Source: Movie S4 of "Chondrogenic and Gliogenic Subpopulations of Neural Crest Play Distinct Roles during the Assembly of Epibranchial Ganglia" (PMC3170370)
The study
The epibranchial ganglia (facial, glossopharyngeal and vagal) are clusters of sensory neurons in the head. Their neurons come from placodes, thickenings of the embryonic ectoderm; their glia come from neural crest. Other neural crest cells make cartilage of the nearby pharyngeal arches. The authors compare wildtype fish with mutants and morphants lacking some of these crest cells, to test what each crest population does for the ganglia.

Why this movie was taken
It is the wildtype control for a late-stage comparison with the sox10 mutant, which lacks crest-derived glia. A living larva, sedated and held in agarose, carries the TgBAC(neuroD:EGFP)nl1 transgene, which marks the cranial ganglia (shown in greyscale, EGFP white). One panel shows the region around the otic vesicle. Each frame is a projection of a confocal z-stack, taken every 15 min for 17.25 h, from 80.00 to 97.25 hours post-fertilization (printed clock). Scale bar 50 µm.

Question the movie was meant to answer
What happens to the shape, arrangement and cells of the cranial ganglia in a wildtype larva between 3 and 4 days of development?

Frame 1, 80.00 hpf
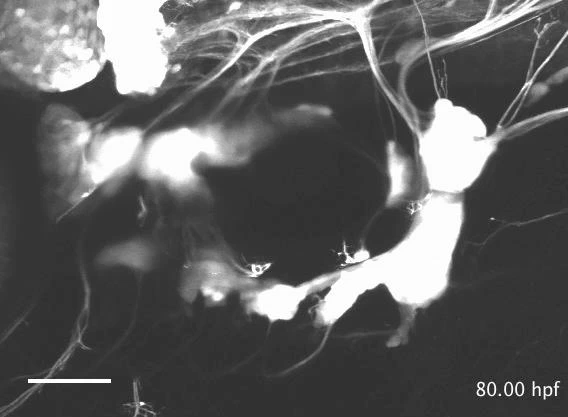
The cranial sensory ganglia, marked by neuroD:EGFP, ring the unlabelled otic vesicle, with anterior toward the eye side and the hindbrain above. Their neurons relay sensation inward: epibranchial neurons carry taste and visceral signals from the pharynx, while neighbouring lateral line and statoacoustic neurons serve hair cells of the skin and ear. Placodes supply the epibranchial neurons; crest supplies the glia, which are unlabelled here. The experiment asks how ganglia with normal glia hold or change their shape and cell arrangement, as a baseline for sox10 mutants.

At 80 h the circuit is already wired. In front of the ear lie probably the trigeminal, anterior lateral line and, brightest against the ear, statoacoustic ganglia; the very bright knobbly mass above them is probably cerebellum, not a ganglion. Behind the ear a rounded mass, probably the posterior lateral line ganglion, sends a nerve tailward and roots into hindbrain tracts. At 3 days zebrafish have one facial, one glossopharyngeal, three small vagal and one large vagal ganglion (PMC3866233). The row below the ear fits this: a faint facial cluster, a blurred glossopharyngeal one beneath the front of the ear, a compact cluster that is probably the first small vagal ganglion, then a broad, lobed vagal mass joined to it by a narrow bridge. Thin nerves descend toward the arches, and small branched arbors look like sensory endings. Saturated EGFP hides individual cells, so neuron number or division cannot be judged.

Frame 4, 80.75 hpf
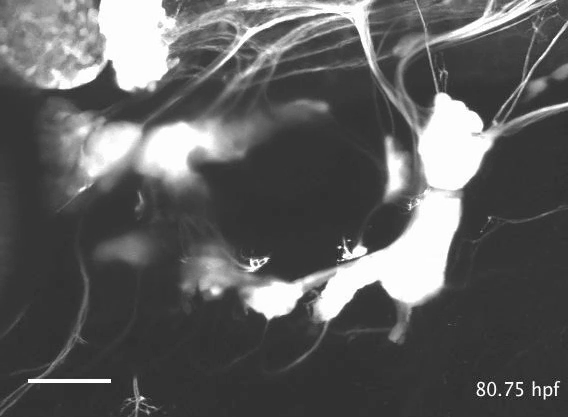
The ganglia hold their form over these 45 minutes, as expected of neuron clusters that are already wired. The presumed posterior lateral line ganglion keeps its rounded outline, and the vagal lobes stay joined by the same narrow bridge to the compact cluster, probably the first small vagal ganglion. Their central roots and descending nerves also keep their courses. No cell body visibly leaves or joins a ganglion, and the small shared shift of the structures is probably drift or slow growth of the head.

The finest sensory endings are more changeable. The twigs of the small arbors beneath the ear alter in outline, and the thin neurite behind the vagal ganglia now has a hooked tip. This probably reflects actin- and microtubule-driven extension and retraction as endings sample their targets, although slight movement in depth could mimic some of it. The anterior ganglion nearest the eye is a little less saturated, more likely from focus or bleaching than from neuron loss.

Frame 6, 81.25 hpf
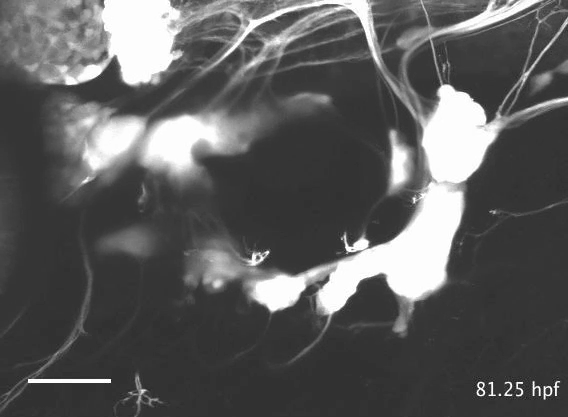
The ganglia still hold their shape and arrangement, while remodelling is confined to the nerve endings. The presumed posterior lateral line and vagal ganglia, the bridge and the central roots all move together by a few micrometres, mostly in the last 15 minutes. This is probably drift of the larva rather than migration, and no neuron visibly separates from its cluster.

At the ear's lower edge, one terminal changes from scattered beads and twigs into a more continuous L-shaped process beside its bright swelling. The neurite behind the vagal ganglia loses its hook and ends in a blunter tip. These changes fit local pruning and regrowth driven by the cytoskeleton, though the accompanying drift could also alter what the projection shows.

The fibre to the L-shaped terminal traces back to the small elongated cluster behind the ear. That suggests a lateral line or statoacoustic ending, on a neuromast or on hair cells of the ear, so the earlier neuromast reading remains open.

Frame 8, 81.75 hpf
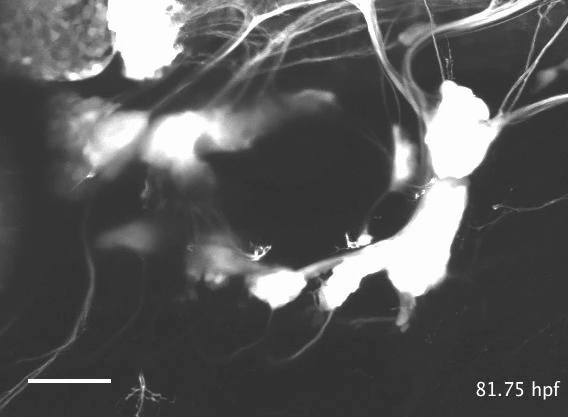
The ganglia stay settled while their sensory endings keep making small adjustments. The presumed posterior lateral line ganglion, vagal lobes and first small vagal cluster keep their overall form, bridge and central roots. They move together by about 2–3 µm, again most simply drift, and no neuron visibly leaves its group.

The L-shaped terminal under the ear persists across this half hour, so it looks like a stable contact rather than a passing projection effect. From its base, a fine twig becomes longer and clearer in the first 15 minutes, reaching a few micrometres forward, and it is still there at the end. The neighbouring ending farther forward rearranges its prongs. The free arbor far below the ear keeps its main branches while its thinnest tips shift. A stable shaft with exploratory tips fits microtubule-supported branches carrying actin-rich filopodia, though neither is labelled. The neurite behind the vagal ganglia makes no clear net advance.

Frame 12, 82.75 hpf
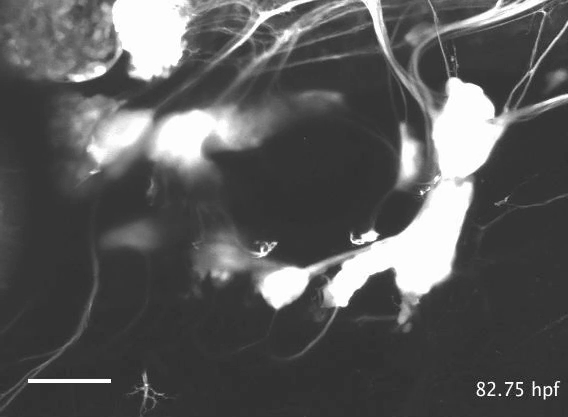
The ganglia keep their arrangement, while sensory endings both withdraw and add branches. Under the ear, the L-shaped terminal loses the forward twig noted earlier: it is fading by 82.00 h and gone by 82.25 h. The terminal's upright arm then shortens and bends into a shallow hook, and its swelling flattens along the ear's edge. The contact site thus outlasts its individual twigs, as expected if most exploratory branches are pruned while the parent axon stays anchored, although tilting in depth could exaggerate the shape change.

Behind the vagal ganglia, the thin neurite gains a fine side twig near its tip by 82.00 h, still present at 82.75 h, probably an exploratory branch rather than sustained outgrowth.

The first small vagal cluster narrows slightly and looks more triangular. This may be slight packing of its neurons, or rotation of the larva, which also shifts the ganglia about 3–4 µm tailward. Its bridge to the larger vagal lobes persists, and no neuron visibly departs.

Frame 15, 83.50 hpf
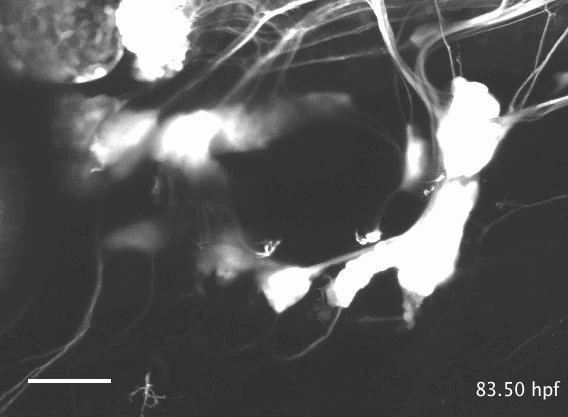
The ganglia keep their arrangement while some sensory endings continue to change. The presumed posterior lateral line and vagal ganglia keep their outlines, roots and bridge, and no neuron visibly leaves them. The ganglia and their roots slide tailward by roughly 2–3 µm, but the fine neurite behind the vagal ganglia and the free arbor below the ear move 1 µm or less. This uneven shift fits a slight roll of the head, or unequal growth of skin and deeper tissue, better than the simple drift suggested earlier.

The neurite behind the vagal ganglia loses its side twig, which breaks into beads before it goes. Its bright tip dims stepwise and ends as a small, faint loop, supporting the reading of a short-lived exploratory branch, though focus could contribute. The forward ending beneath the ear gathers its scattered prongs into a clearer fan, while its hooked neighbour persists, so endings only tens of micrometres apart probably remodel independently.

The first small vagal cluster tapers further toward its descending nerve. Packing of its neurons or the roll could explain this.

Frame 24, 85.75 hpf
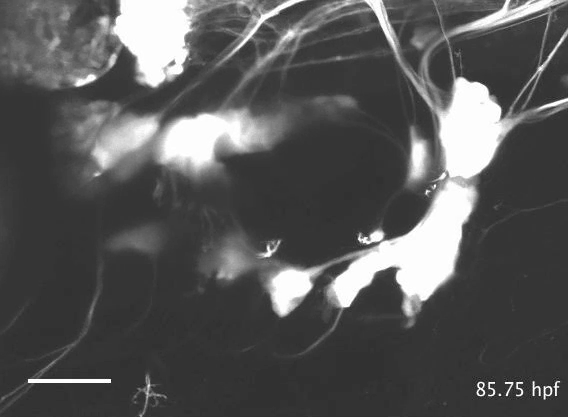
The ganglia keep their positions and connections over these two hours, while their surfaces and peripheral endings are reshaped slowly. The presumed posterior lateral line ganglion now has a more scalloped edge, and the pale seam between it and the vagal mass, present since 80 h, begins to darken. Outside the ganglia, the presumed cerebellum becomes gradually more knobbly along its lower margin. Rounded neurons may be settling into clearer groups, though the head's slight roll, which carries the anterior ganglia about 3 µm farther tailward, could reveal existing contours. No cell body detaches.

The first small vagal cluster looks more compact, narrowing from about 34 to 29 µm as its EGFP saturation falls. Its bridge stays continuous and can now be traced farther along the upper edge of the vagal ganglion, which suggests that it is a bundle of axons heading toward the hindbrain rather than a strand of migrating cells.

Under the ear, the forward ending changes from a broad fan to a few upright prongs, and its hooked neighbour becomes more compact, continuing the pruning seen earlier. The curved vagal branch loses visible distal length, but fading or depth could explain that.

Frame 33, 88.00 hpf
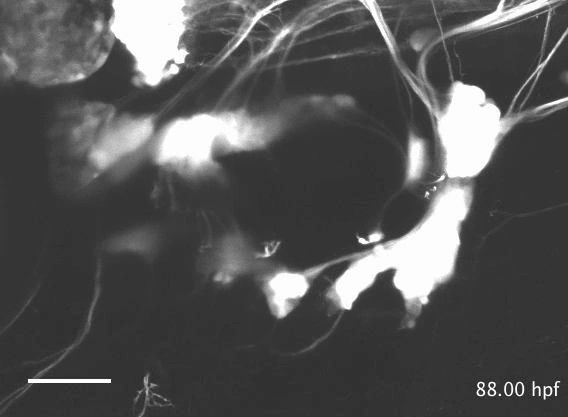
The ganglia keep their arrangement and connections, while individual neurons become easier to make out at their edges. The presumed posterior lateral line ganglion develops clearer rounded lobes with narrow clefts between them. The first small vagal cluster gains a notch and uneven brightness, and small rounded bodies stand out at the large vagal mass's lower edge. This continues the slow surface reshaping, probably as neurons round up and pack within the ganglia. Reduced saturation could reveal boundaries that already existed, and no neuron visibly separates.

Peripheral endings still change faster. Beneath the ear, the terminal keeps a hook with an upright arm until about 87.5 h, then flattens within half an hour to a low process with a short spur, while its bright swelling stays anchored. The free arbor extends its lower branches to one side as its upper twigs rearrange, so branches are being redistributed rather than simply lost.

The anterior ganglia now shift about 2 µm forward, slightly more than the posterior ones. This reversal favours a slight head roll over steady growth as the cause of the earlier tailward shift.

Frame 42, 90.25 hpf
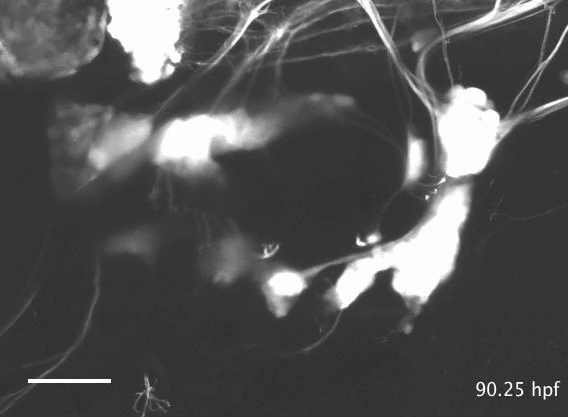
The ganglia keep their positions and connections while a new fine process grows below the large vagal mass. The small body on the stalk at its lower tip extends a thread forward from about 88 h, reaching roughly 17 µm by 88.75 h; its end then splits into twigs that dim by 90.25 h. This is probably exploratory growth by a nerve ending or neuron, though depth may affect how much is seen.

Differences between neurons also become clearer. The presumed posterior lateral line ganglion shows more distinct lobes and a darker gap from the vagal mass, and the first small vagal cluster resolves into a bright upper part and a dimmer lower tip. Packing, unequal neuroD:EGFP levels, fading or focus could explain this. A rounded body on the vagal mass's lower edge becomes indistinct by about 89.5 h, but it cannot be followed as a departing or dying neuron.

Beneath the ear, the flattened terminal rebuilds a short upright arm by 89 h and keeps it, so the branch is renewed at a fixed contact. Its forward neighbour curls into a cup of prongs. Fine fibres from the elongated cluster behind the ear to small beaded endings become easier to trace, suggesting that it supplies several targets.

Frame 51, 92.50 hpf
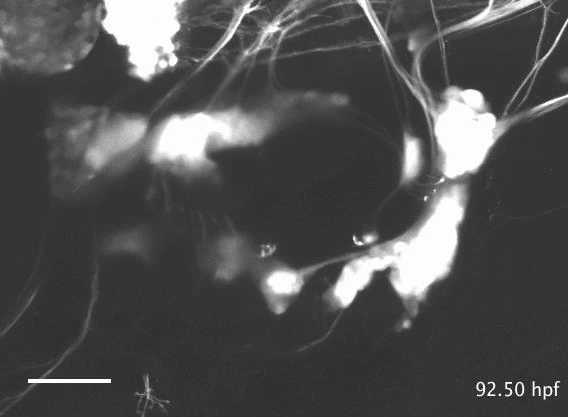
The vagal complex keeps its connections while its internal organisation becomes easier to see. The strip of cells joining its front lobe to the main mass gradually resolves into small rounded bodies, probably neuron somata, with dimmer gaps between them, and the front lobe looks slimmer and more uneven. Neurons may be sorting into tighter subgroups, but the general loss of saturation could reveal the same cells without any movement. Separate round cells also appear along the lower edge of the presumed cerebellum by 91.5 h, so the clearer cell outlines are not special to ganglia. No soma visibly crosses between clusters, and the axon bundle to the first small vagal cluster stays continuous. The process below the vagal mass has faded almost from view, so that extension did not last.

Beneath the ear, the terminal's upright arm bends into a beaded crescent by about 91.75 h and keeps that form, while its swelling stays in place. Its forward neighbour gathers into a more compact, ring-like cluster. Both may be wrapping around target cells such as hair cells, which are unlabelled. The curved vagal branch can still be traced, which favours fading over the retraction considered earlier.

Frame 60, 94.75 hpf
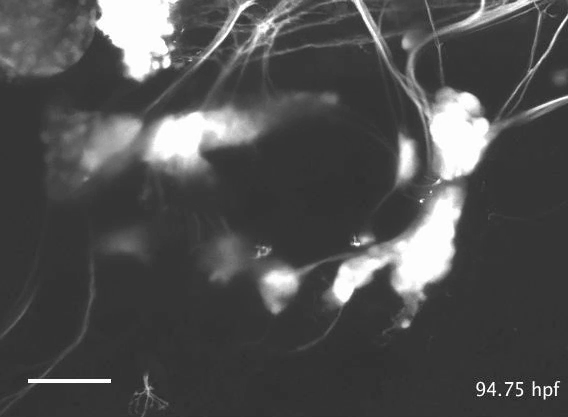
The ganglia keep their arrangement, connections and central roots, while the body below the vagal mass again sends out fine processes. By 94.5 h it bears thin extensions, and at 94.75 h one reaches roughly 14 µm forward; the stalk above looks more irregular. A similar thread grew and faded here between about 88 and 91 h, so a nerve ending or neuron is probably extending and withdrawing repeatedly, although depth could hide or reveal existing twigs. The deeper ganglia slide 2–4 µm forward while the superficial free arbor stays in place, so the head is still rolling slightly. The body stays attached, so nothing indicates a departing neuron.

Rounded cells of differing brightness stand out further on the presumed posterior lateral line ganglion. The first small vagal cluster keeps its brighter upper part and dimmer tip, though the upper part is now less saturated.

Beneath the ear, the terminal's beaded crescent collapses by about 94 h into a low, compact knot, from which a thin upright prong rises again by 94.75 h. Its forward neighbour opens from a ring into looser loops. The free arbor's lower branches spread more toward the eye side, so remodelling continues on anchored axons.

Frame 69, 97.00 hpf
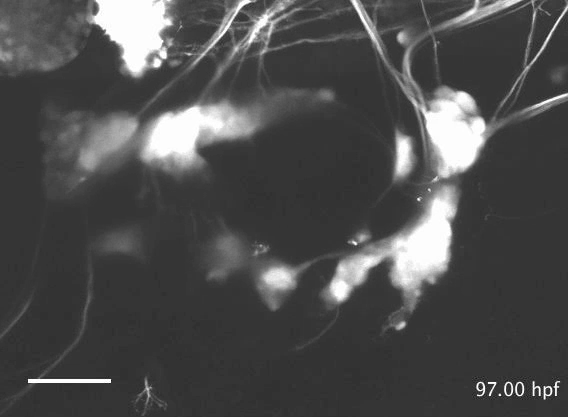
The wildtype ganglia finish almost the whole recording in the arrangement they had at 80 h, with their neurons cohesive and their roots and bridge intact, while remodelling continues at the nerve endings. The small process-bearing body below the vagal mass stays on its stalk but sits a few micrometres farther from the ganglion, and by 97 h its fine extensions form a small loop. They have now been visible for over two hours, so a sprouting nerve ending or neuron is likelier than a passing change of depth, though the continuing slight roll and focus may still contribute.

Beneath the ear, the terminal's last upright prong persists until about 96.25 h and is lost by 96.75 h, leaving a flat knot anchored beside its swelling.

Rounded contours stand out further along the vagal mass, and the front lobe now shows one bright body at its tip. Since EGFP saturation falls in several ganglia together, fading or focus probably reveals existing neurons. No neuron visibly divides, dies or departs; unlabelled glia may help maintain this cohesion, but this control alone cannot test that.

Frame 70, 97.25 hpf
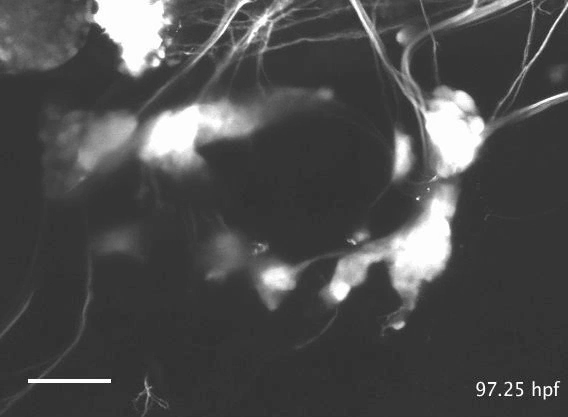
The ganglia end the recording without visible rearrangement in this last quarter hour. The presumed posterior lateral line and vagal ganglia keep their outlines, the axon bundle to the first small vagal cluster remains continuous, and the bright body at the tip of the front vagal lobe stays in place. The process-bearing body below the vagal mass keeps its stalk and fine extensions, so it is still attached rather than migrating away. The knot beneath the ear loosens into a short, beaded line beside its swelling, a change small enough to be ordinary terminal motility or a slight change in depth.

The first small vagal cluster is still brighter above than at its tip, and part of an anterior nerve dims, probably through focus.

Across 17 h, this wildtype larva therefore keeps its ganglia cohesive and connected while nerve endings remodel. Normal glia may support that stability, but only comparison with the sox10 mutant can test it.

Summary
Cranial sensory neurons relay signals from the pharynx, skin and ear to the hindbrain. Placode-derived epibranchial neurons sit in clusters with crest-derived glia, which are unlabelled here. At 80.00 h the neuroD:EGFP ganglia already have central roots and peripheral nerves. The presumed posterior lateral line ganglion, the large vagal mass with its front lobe, and a compact cluster that is probably the first small vagal ganglion keep their order around the ear to 97.25 h. The presumed facial and glossopharyngeal ganglia are blurred, so little can be said about them.

Their contours change slowly. A seam between the posterior lateral line and vagal ganglia, present from the start, becomes a clear dark gap by 90.25 h, and a slender, probably axonal, bundle links the compact cluster to the vagal mass. Rounded neurons stand out from about 88 h. Saturation falls throughout, and the anterior ganglia slide about 12 µm tailward by 85.75 h and almost fully back by 97 h while the superficial free arbor does not return, so fading and head roll probably contribute.

Nerve endings change faster: the terminal beneath the ear is L-shaped at 81.75 h, curled at 85.75 h, a crescent at 92.50 h and a short line at 97.25 h.

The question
In this wildtype larva, the ganglia remain cohesive, connected and in order while looking slimmer and more lobed, as frames 80.00, 85.75, 92.50 and 97.25 show together. Individual neurons become easier to distinguish at 92.50 and 97.25 h, but no soma visibly migrates away, divides or dies. The small body below the vagal mass stays attached.

The movie answers the question partly. It is clear about overall arrangement, but early saturation and projection prevent cell counts, and true condensation cannot be separated from fading. It shows one larva without labelled glia, so it cannot show what the glia contribute; that needs the sox10 comparison.

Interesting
First, the terminal beneath the ear repeatedly changes shape beside a persistent swelling (81.75–97.25 h). Its axon may renew branches on a stable target, perhaps hair cells. I am fairly sure of the remodelling and unsure of the target. Single-axon labelling with hair-cell and synaptic markers, then hair-cell ablation, would test this.

Second, the body below the vagal mass extends a fine process twice: a thread of about 17 µm by 88.75 h, largely faded by about 91 h, then new extensions from about 94.5 h that form a loop by 97 h. It could be a sprouting neuron or a nerve ending. I am fairly confident of both episodes, but unsure of its identity and of how far depth hides the process in between. Photoconverting the body and imaging with nuclear and membrane markers would decide.

Third, neurons within one ganglion come to differ in brightness, including a bright body at the front vagal lobe's tip at 97.25 h. They may differ in age or neuroD activity. Confidence is low, because depth and bleaching could do this. Unsaturated imaging with a constitutive neuronal reporter and birthdating would test it.

